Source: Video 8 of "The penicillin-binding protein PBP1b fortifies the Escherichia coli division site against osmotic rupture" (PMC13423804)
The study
The authors examine whether and how PBP1b acts at the division site. Part of it uses purified proteins to test whether the cytoplasmic N-terminal peptide of the long (alpha) PBP1b isoform interacts with FtsA, the protein that attaches FtsZ filaments to the membrane.

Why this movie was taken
It is a cell-free assay. Alexa 488-labelled FtsZ (1.25 µM) and unlabelled FtsA (0.4 µM) self-organise into treadmilling filaments on a supported lipid bilayer with ATP and GTP. At 2 min, 0.4 µM Cy5-labelled, His-tagged peptide carrying the R6E substitution (arginine 6 to glutamate) is added; a companion movie uses the unmodified peptide. TIRF microscopy, one frame per 2 s, clock in min:s from 00:00 to 15:00. Two panels show the two channels; they are unlabelled, but left (yellow) is presumably FtsZ and right (magenta) the peptide. Scale bar 5 µm.

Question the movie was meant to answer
How do the FtsZ signal at the membrane and the peptide signal behave before and after the R6E peptide is added?

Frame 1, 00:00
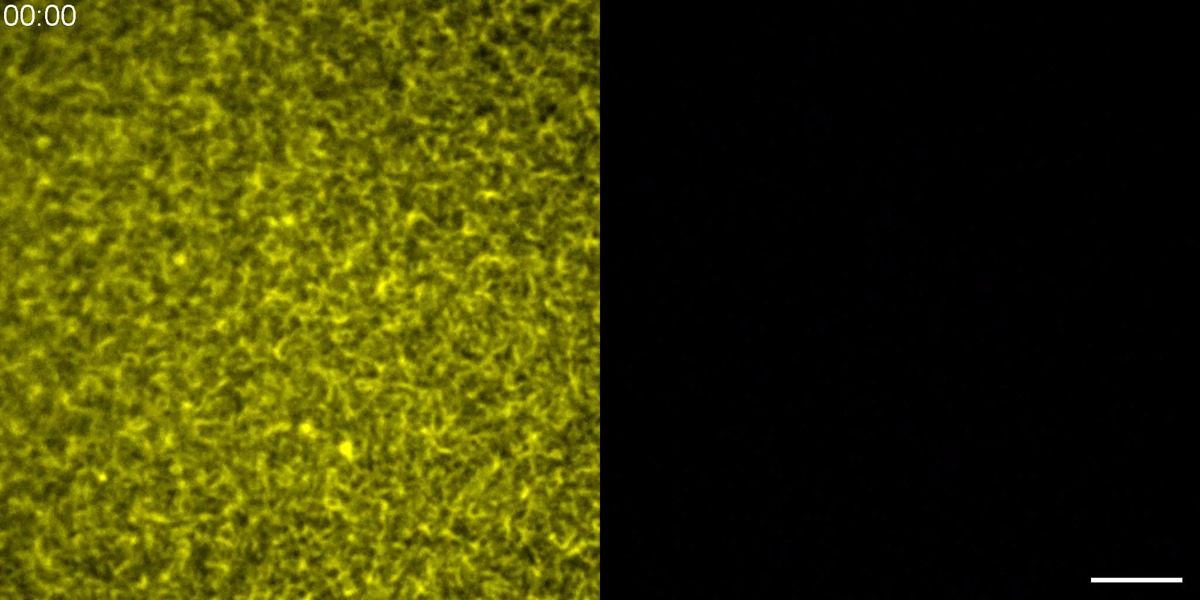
FtsZ, the bacterial tubulin homologue, has already assembled at the membrane, where FtsA holds it. In this minimal system FtsA binds the lipid bilayer through an amphipathic helix and captures the C-terminal tail of FtsZ (PMC9098913). FtsZ polymerises with GTP, and hydrolysis lets filaments gain subunits at one end and lose them at the other, so they treadmill although individual subunits stay put. In cells, this machinery organises the division site and helps distribute the cell wall synthases.

Because TIRF excites only a thin layer at the bilayer, the Alexa 488 signal mainly reports membrane-recruited FtsZ. It forms a dense mesh of short, curved, interwoven bundles, with arcs and small ring-like swirls and a few bright spots that are probably aggregates or thick bundles. One frame cannot show treadmilling.

The peptide channel is black, as expected before addition at 2 min, but it lacks even visible camera background, so it may be clipped by the display or not recorded, and is a weak baseline. The R6E substitution swaps a positive charge for a negative one, testing whether this arginine matters for interaction with FtsA. The His tag probably tethers the peptide to nickel-chelating lipids, as for the FtsN peptide in a similar assay (PMC9098913); if so, peptide signal at the membrane alone would not prove FtsA binding. Co-patterning with the filaments, or a change in FtsZ, would be more telling.

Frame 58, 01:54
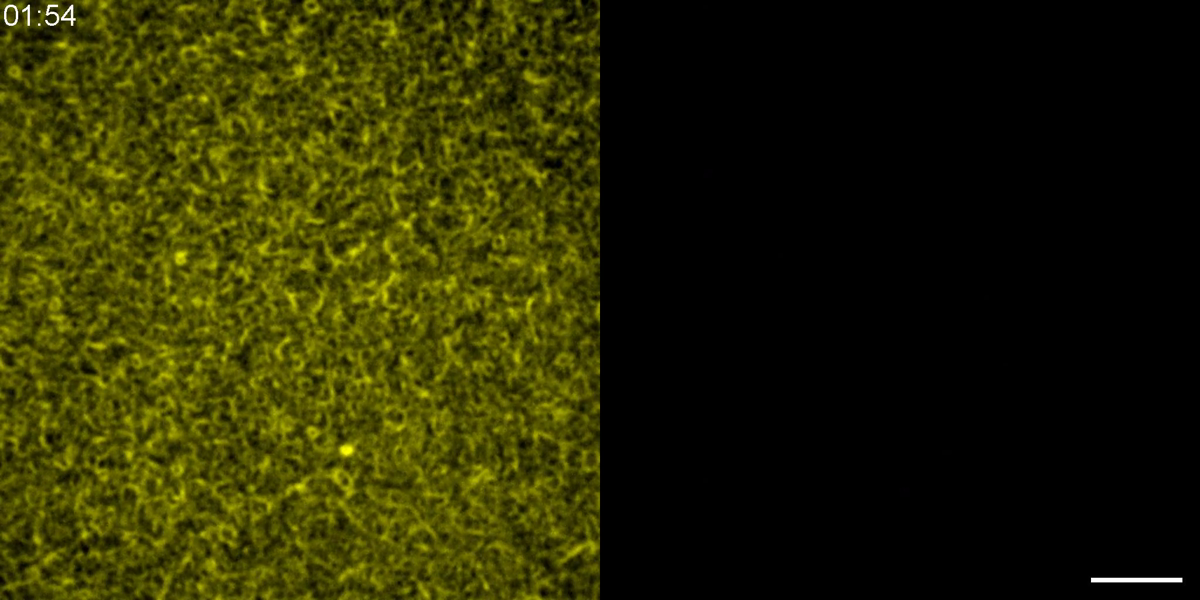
FtsZ keeps turning over at the membrane before any peptide is present. Bundles change course and are replaced throughout the mesh between sampled times, while one compact bright body stays put, so it is probably an immobile aggregate rather than part of the dynamic network. This fits treadmilling, although frames this far apart cannot show filament direction or speed. Small closed rings about 1 µm across are now easier to pick out, and one next to the aggregate recurs over the last minute. In other FtsA–FtsZ reconstitutions, such rings are curved filaments chasing their own tails.

The FtsZ signal falls mostly within the first 40 s, then changes little. Photobleaching, loss of initial out-of-focus haze or the network settling toward steady state could each contribute. Since it precedes the peptide, which is still undetectable, R6E cannot be the cause, and any later effect should be judged against the dimmer, nearly stable level just before addition.

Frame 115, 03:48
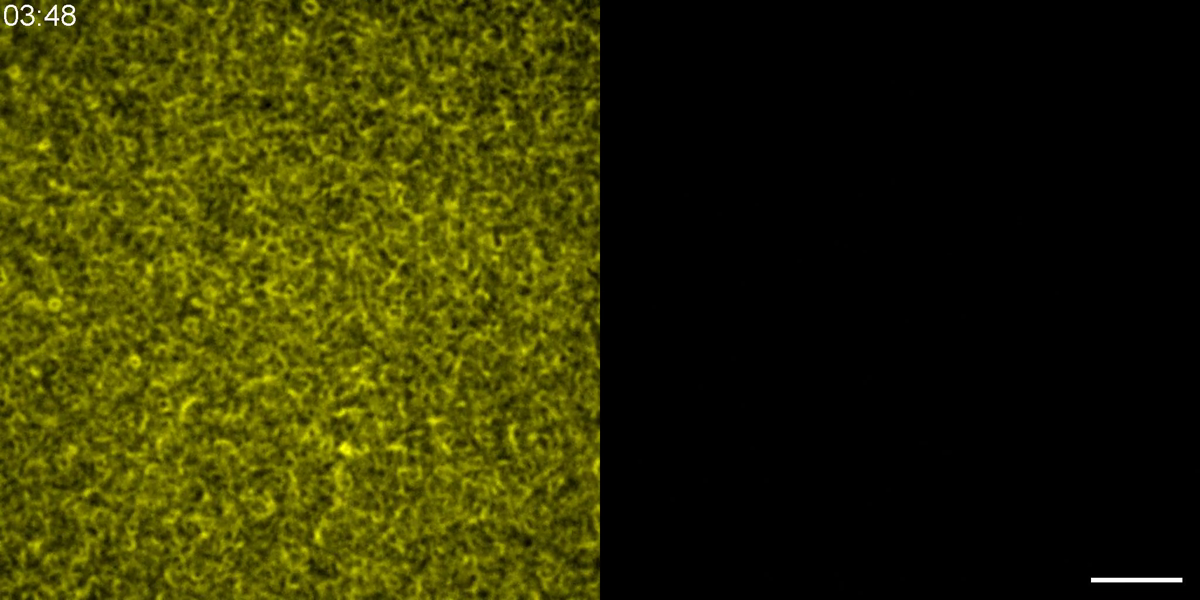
FtsZ keeps its treadmilling-type turnover through the nominal 2 min mark and for almost two minutes afterwards, while the amount at the membrane slowly grows. Its signal reaches a low near 01:50, then climbs steadily by about 20% to 03:48, and bundles are still replaced throughout the mesh. FtsA therefore not only keeps anchoring filaments but probably recruits more FtsZ, although a slow focus change could add to the gain. There is no disassembly or reorganisation. Small rings still come and go: the one beside the immobile aggregate is clear around 03:10 but indistinct by 03:48, while others persist elsewhere.

The R6E peptide channel remains completely black, with no visible camera background, so it cannot show whether peptide has reached the bilayer. Late addition, a channel not yet recorded, or a display range that hides weak signal would all look the same, and so would failure to bind FtsA. The FtsZ rise has no measured link to peptide, and any later effect should be judged against this rising level.

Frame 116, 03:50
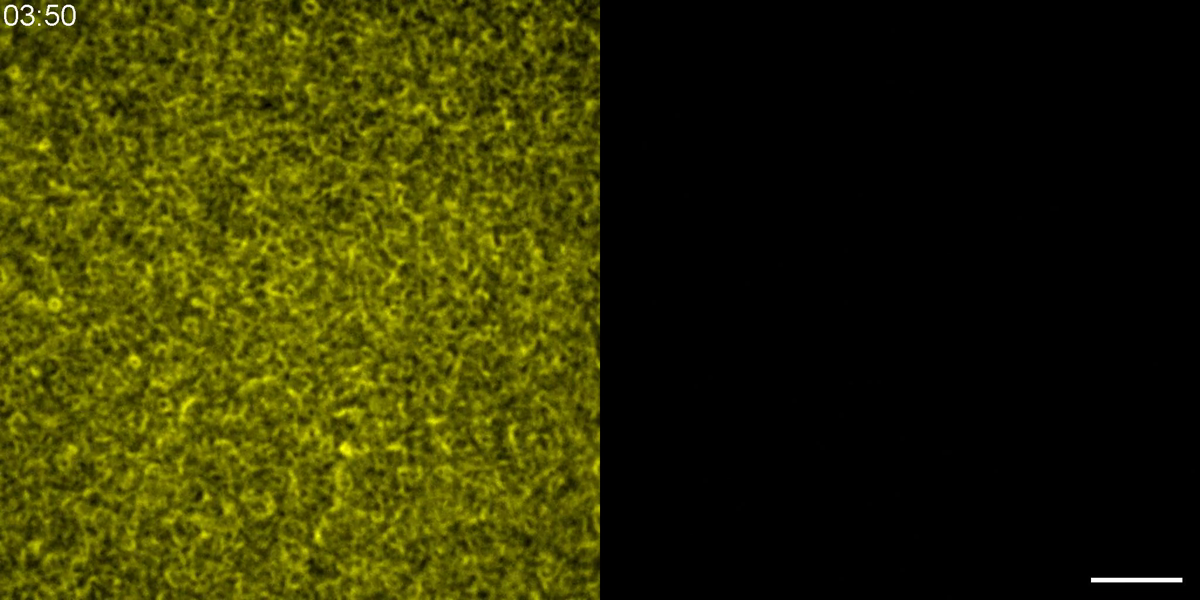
The FtsZ network is essentially unchanged over these two seconds, and that helps set its timescale. Most bundles, arcs and small rings can be matched one to one between the frames, with only slight local changes in brightness and shape, whereas frames tens of seconds apart showed bundles replaced. The filaments therefore persist over seconds and remodel more slowly. This fits treadmilling: in other FtsA–FtsZ reconstitutions it advances by tens of nanometres per second, so a two-second step would be about 0.1 µm or less, below the optical resolution. The pair cannot show direction by itself.

FtsA still holds FtsZ on the bilayer at the same overall level, with no sign of detachment or reorganisation. The R6E peptide shows no recognisable membrane signal or filament-like pattern nearly two minutes after its nominal addition, so weak binding, late arrival and a display range too insensitive for faint signal all remain possible.

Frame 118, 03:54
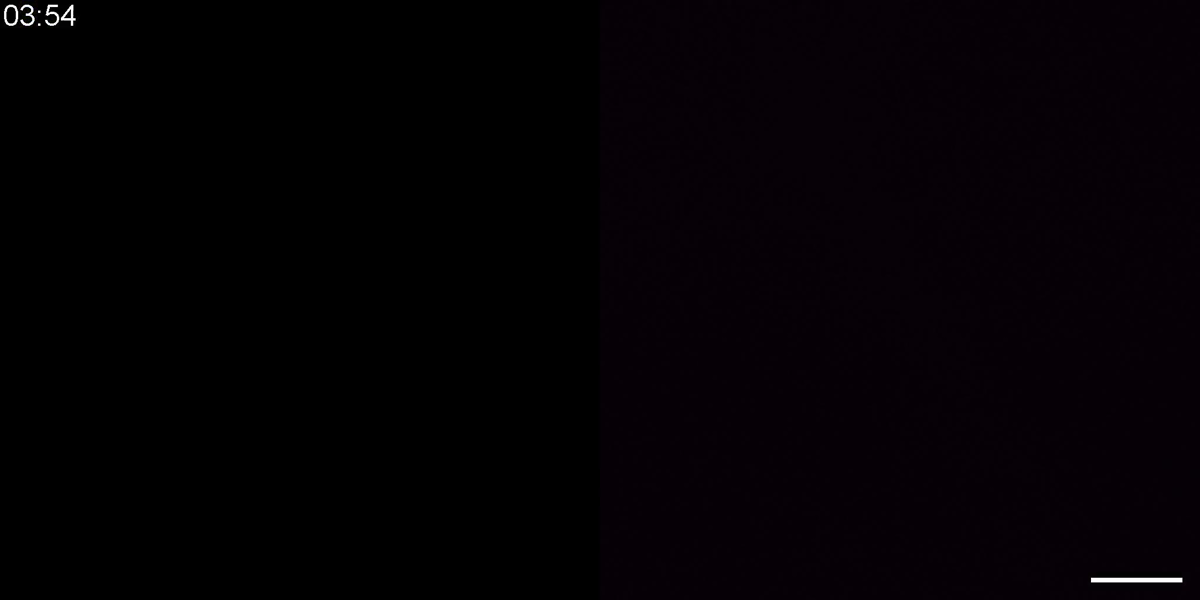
FtsZ filaments very probably remain on the bilayer, because their signal disappears too completely and abruptly for disassembly. The whole channel goes black within a single two-second step, by 03:52, losing the immobile aggregate and diffuse background along with the mesh, whereas the preceding frames showed bundles persisting over seconds. Even rapid FtsA detachment or GTP exhaustion should leave fading remnants, so an interruption in FtsZ imaging, probably for peptide addition, is the likelier explanation.

The peptide channel is black at 03:52 and then shows a very faint, flat tone at 03:54, with no filaments, rings or illumination gradient. A real Cy5 signal in TIRF should carry some unevenness, so this is probably a blank frame, not dilute peptide, and gives no evidence for or against recruitment to FtsA–FtsZ filaments. If this is when the chamber was opened, the peptide is being added now and not at the nominal 2 min. FtsZ's response must await its signal's return.

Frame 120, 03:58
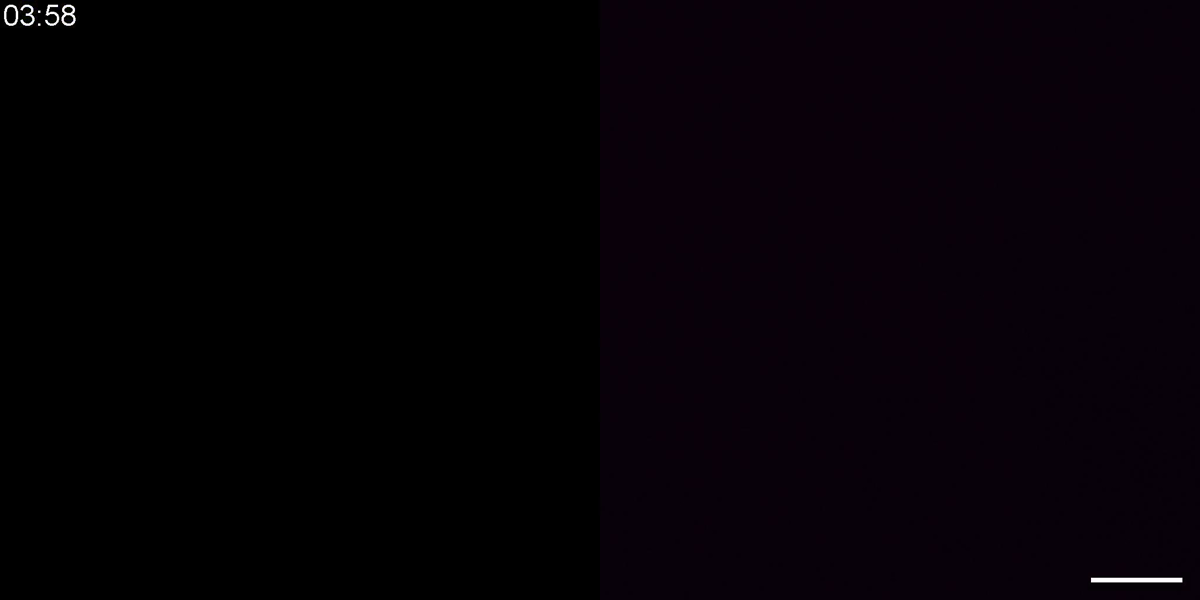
The state of the FtsA–FtsZ network still cannot be read, because the FtsZ channel stays completely black through these four seconds. Nothing new supports disassembly, and an interruption in FtsZ imaging remains the better explanation.

The R6E peptide gives no usable signal either. Its channel stays flat from 03:54 to 03:56 and shifts by only a few grey levels at 03:58, without bundles, arcs, rings or the uneven illumination expected of real fluorescence. Such a uniform shift is most likely a compression effect in blank frames and should not be read as Cy5 peptide mixing in or binding lipids. Only the return of both channels can show whether peptide has reached the bilayer and whether FtsA still holds the filaments.

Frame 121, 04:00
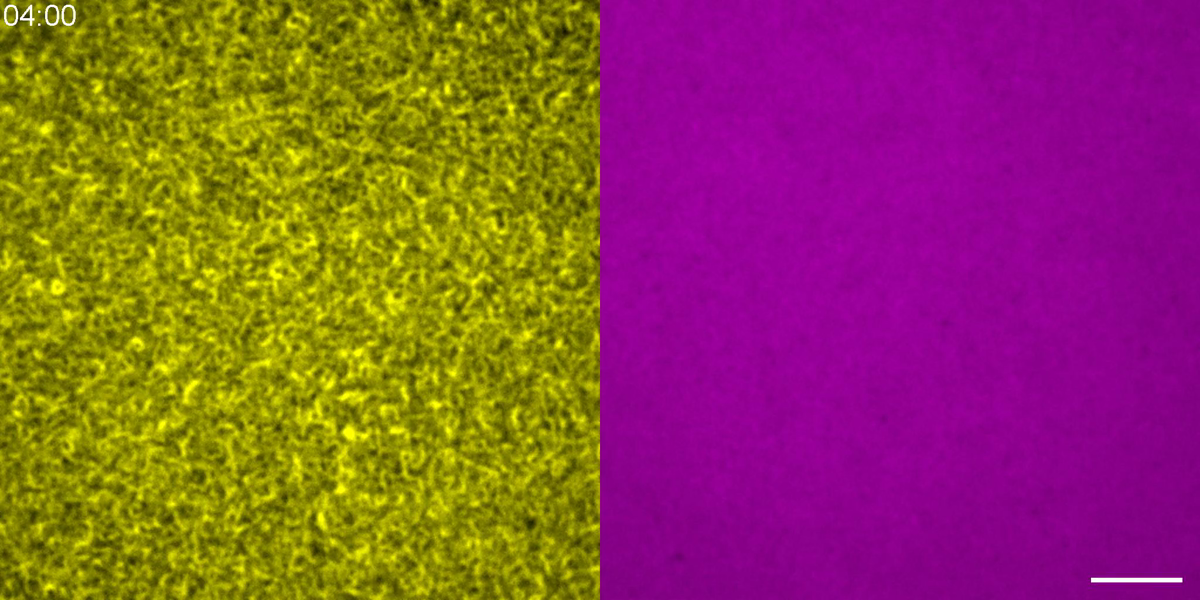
FtsZ filaments are still anchored to the bilayer by FtsA, and the same network has come through the gap. Once a sideways field shift of about 1 µm is allowed for, the bundles at 04:00 match those at 03:50 as well as any two views 10 s apart did before. The mesh therefore never left; only its imaging stopped, probably while peptide was added. FtsZ is, however, nearly 50% brighter than at 03:50, so more FtsZ is already at or near the membrane, probably from mixing, unless imaging conditions changed when the field moved.

The R6E peptide channel jumps from almost black to a strong, nearly even signal over the same step. Because both channels switch together, the jump mostly reflects imaging resuming after peptide addition, not binding in two seconds. The even layer shows no copy of the FtsZ mesh; if anything it is very slightly dimmer over the bundles. It fits peptide in solution plus peptide spread over the bilayer, probably through its His tag on nickel lipids. Presence there alone does not show FtsA binding; FtsZ's response over the coming minutes is the test.

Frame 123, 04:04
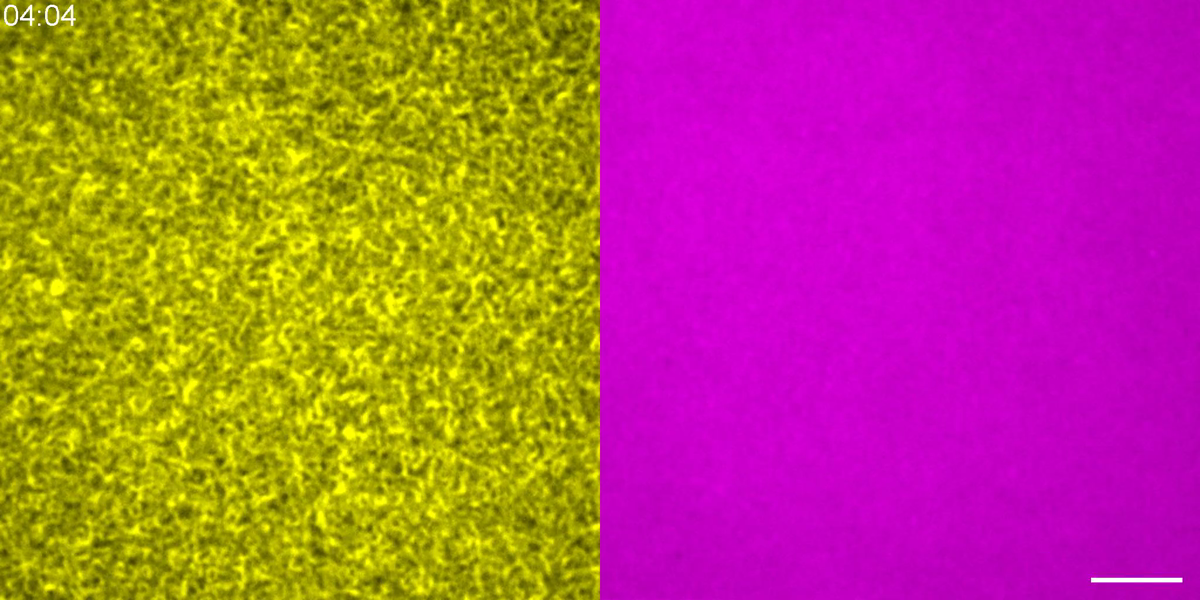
The R6E peptide is probably still accumulating near the bilayer while the membrane-held FtsZ network also gains signal. Peptide fluorescence climbs by roughly 40% across the whole field in four seconds, and the second two-second step is smaller than the first. That slowing is what one would expect as binding sites fill or as the peptide near the surface approaches equilibrium with solution, although two steps are too few to tell these apart or to exclude mixing. FtsZ brightens by nearly a fifth over the same four seconds. Both proteins could be redistributing after the addition; a shared illumination change is not excluded, but the mesh stays equally sharp, which argues against focus.

The added peptide stays evenly spread, with no bundles or rings copied from the FtsZ mesh. This fits His-tag tethering to lipids, still a guess, or dissolved peptide, more than concentration along FtsA-bound filaments. FtsA still holds a dense FtsZ network with only local remodelling, so rising peptide causes no immediate detachment, though four seconds is too short to exclude a slower effect.

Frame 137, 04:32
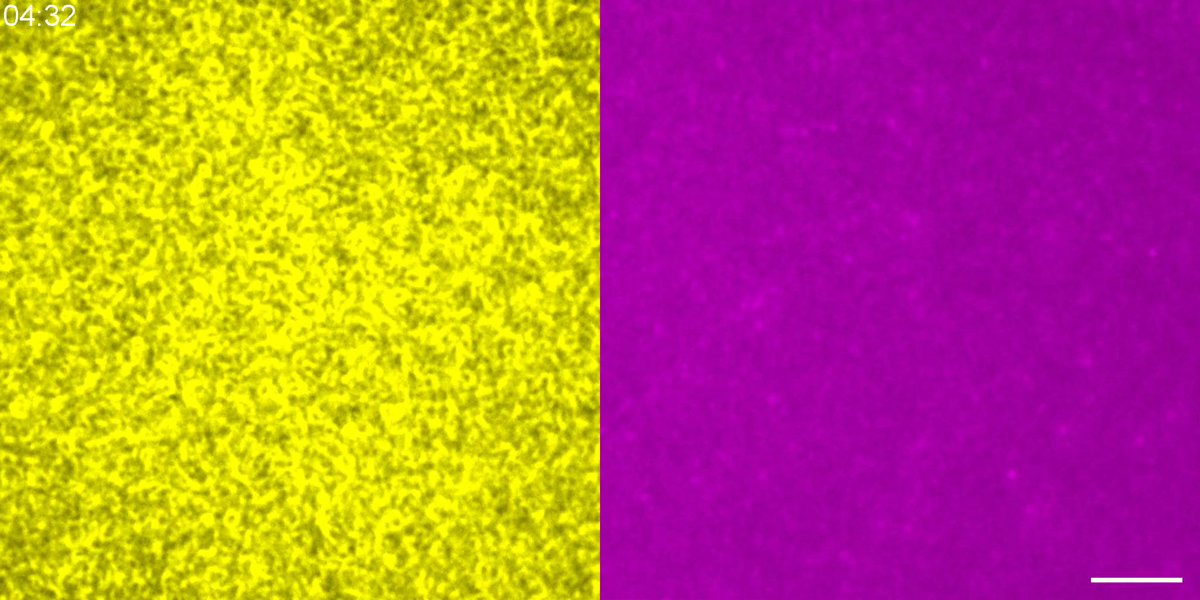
The membrane-held FtsZ network becomes denser while the R6E peptide signal falls, so the peptide is not simply following the filaments. FtsZ signal rises mostly by about 04:22, then levels off as gaps in the mesh fill, although display saturation may hide further gain and now masks the aggregate. FtsA may be recruiting more FtsZ, perhaps as proteins re-equilibrate after mixing. A peptide effect is possible, but the unmodified-peptide movie is needed to judge it. There is no sign of detachment.

The peptide peaks near 04:08 and then declines steadily across the field to below its 04:04 level. This overshoot weakens my idea that it was filling membrane sites: a concentrated pulse of dissolved peptide dispersing is probably at least as likely, with Cy5 bleaching another contributor. As the haze fades, small spots and a short streak emerge and mostly stay put, probably peptide stuck at bilayer defects or aggregates. They do not trace the mesh, so recruitment by FtsA remains unsupported.

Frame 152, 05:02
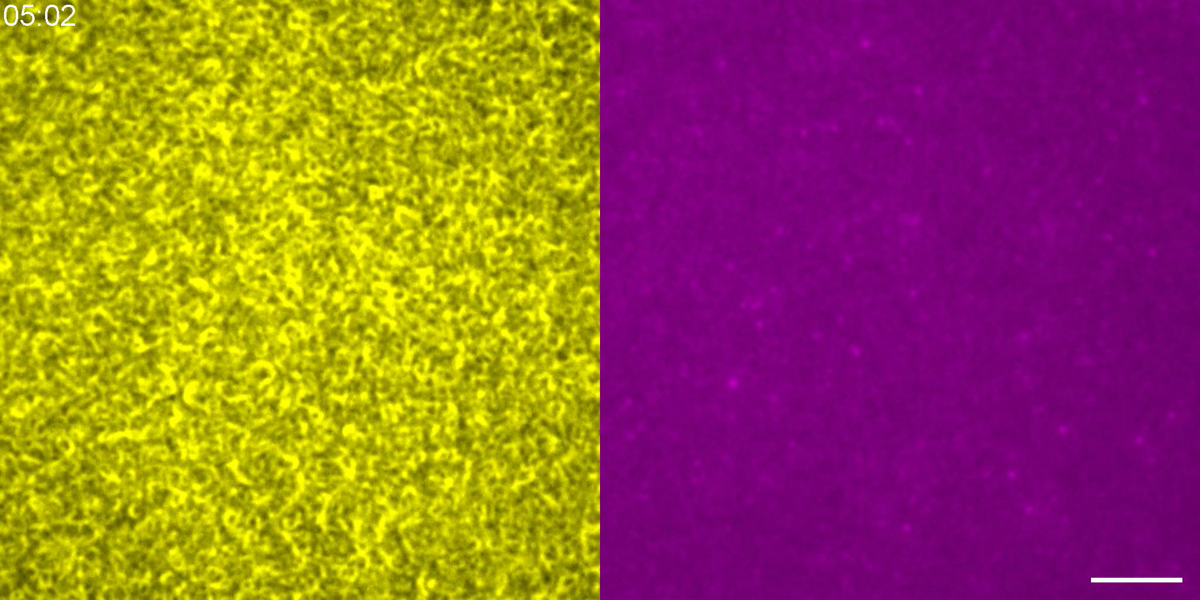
The membrane-held FtsZ network is losing its transient excess signal while staying assembled. Its brightness eases slightly until about 04:42, then falls more clearly. Gaps reopen across the mesh, and short curved bundles, arcs and small rings stand out again, with some features recognisable over several seconds as others remodel. Part of the extra signal at 04:32 was therefore probably a passing surplus of FtsZ near the bilayer or diffuse haze after mixing, not lasting densification. Photobleaching could add to the fall, and a modest net loss of filaments cannot be excluded, but FtsA clearly still anchors a dense network.

The R6E peptide keeps declining evenly, by roughly a quarter, which fits dissolved peptide dispersing, release from the bilayer or Cy5 bleaching. Isolated spots sharpen as this background drops; one that becomes clear around 04:42 then stays put, probably an immobile peptide cluster. No arcs or rings can be seen in the peptide signal, but pixel by pixel it has become very slightly brighter where FtsZ is brighter, a modulation of only about 0.2%. That could be a trace of binding through FtsA or slight Alexa 488 spill-over, so it does not establish recruitment.

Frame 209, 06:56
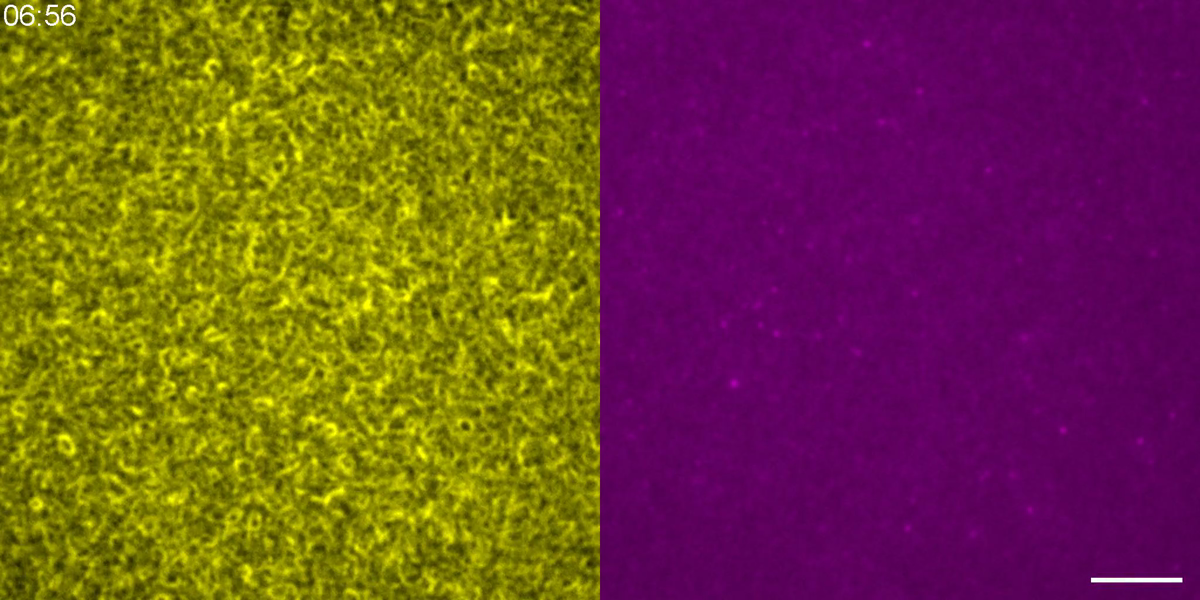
FtsA still holds a dense FtsZ network on the bilayer, now settling after the post-addition surplus. Most of the FtsZ decline comes by about 05:40 and later loss is slower, which fits the surplus relaxing, with photobleaching or modest filament loss possible contributors. The mesh neither breaks into patches nor detaches, and stays brighter than just before addition, so R6E causes no wholesale disassembly nearly three minutes after its signal appeared. The long-immobile bright aggregate, however, is no longer distinct by about 06:00.

Surrounding bundles are replaced between sampled times, yet several small rings stay in place from about 05:40 to 06:56. Brightness moves around such rings predominantly clockwise as displayed, so they are curved filaments chasing their tails, a closed path that lets them turn over without travelling. Clockwise turning was also the consistent sense for membrane-targeted FtsZ in other work (PMC5979038).

The R6E peptide falls evenly by roughly a fifth, slowing late, probably through dispersal, release or Cy5 bleaching. Its isolated spots stay fixed, as immobile clusters would, and no clear peptide rings accompany the stable FtsZ rings. Strong recruitment by FtsA is therefore unlikely, but the peptide's very faint covariation with the mesh leaves room for a weak interaction.

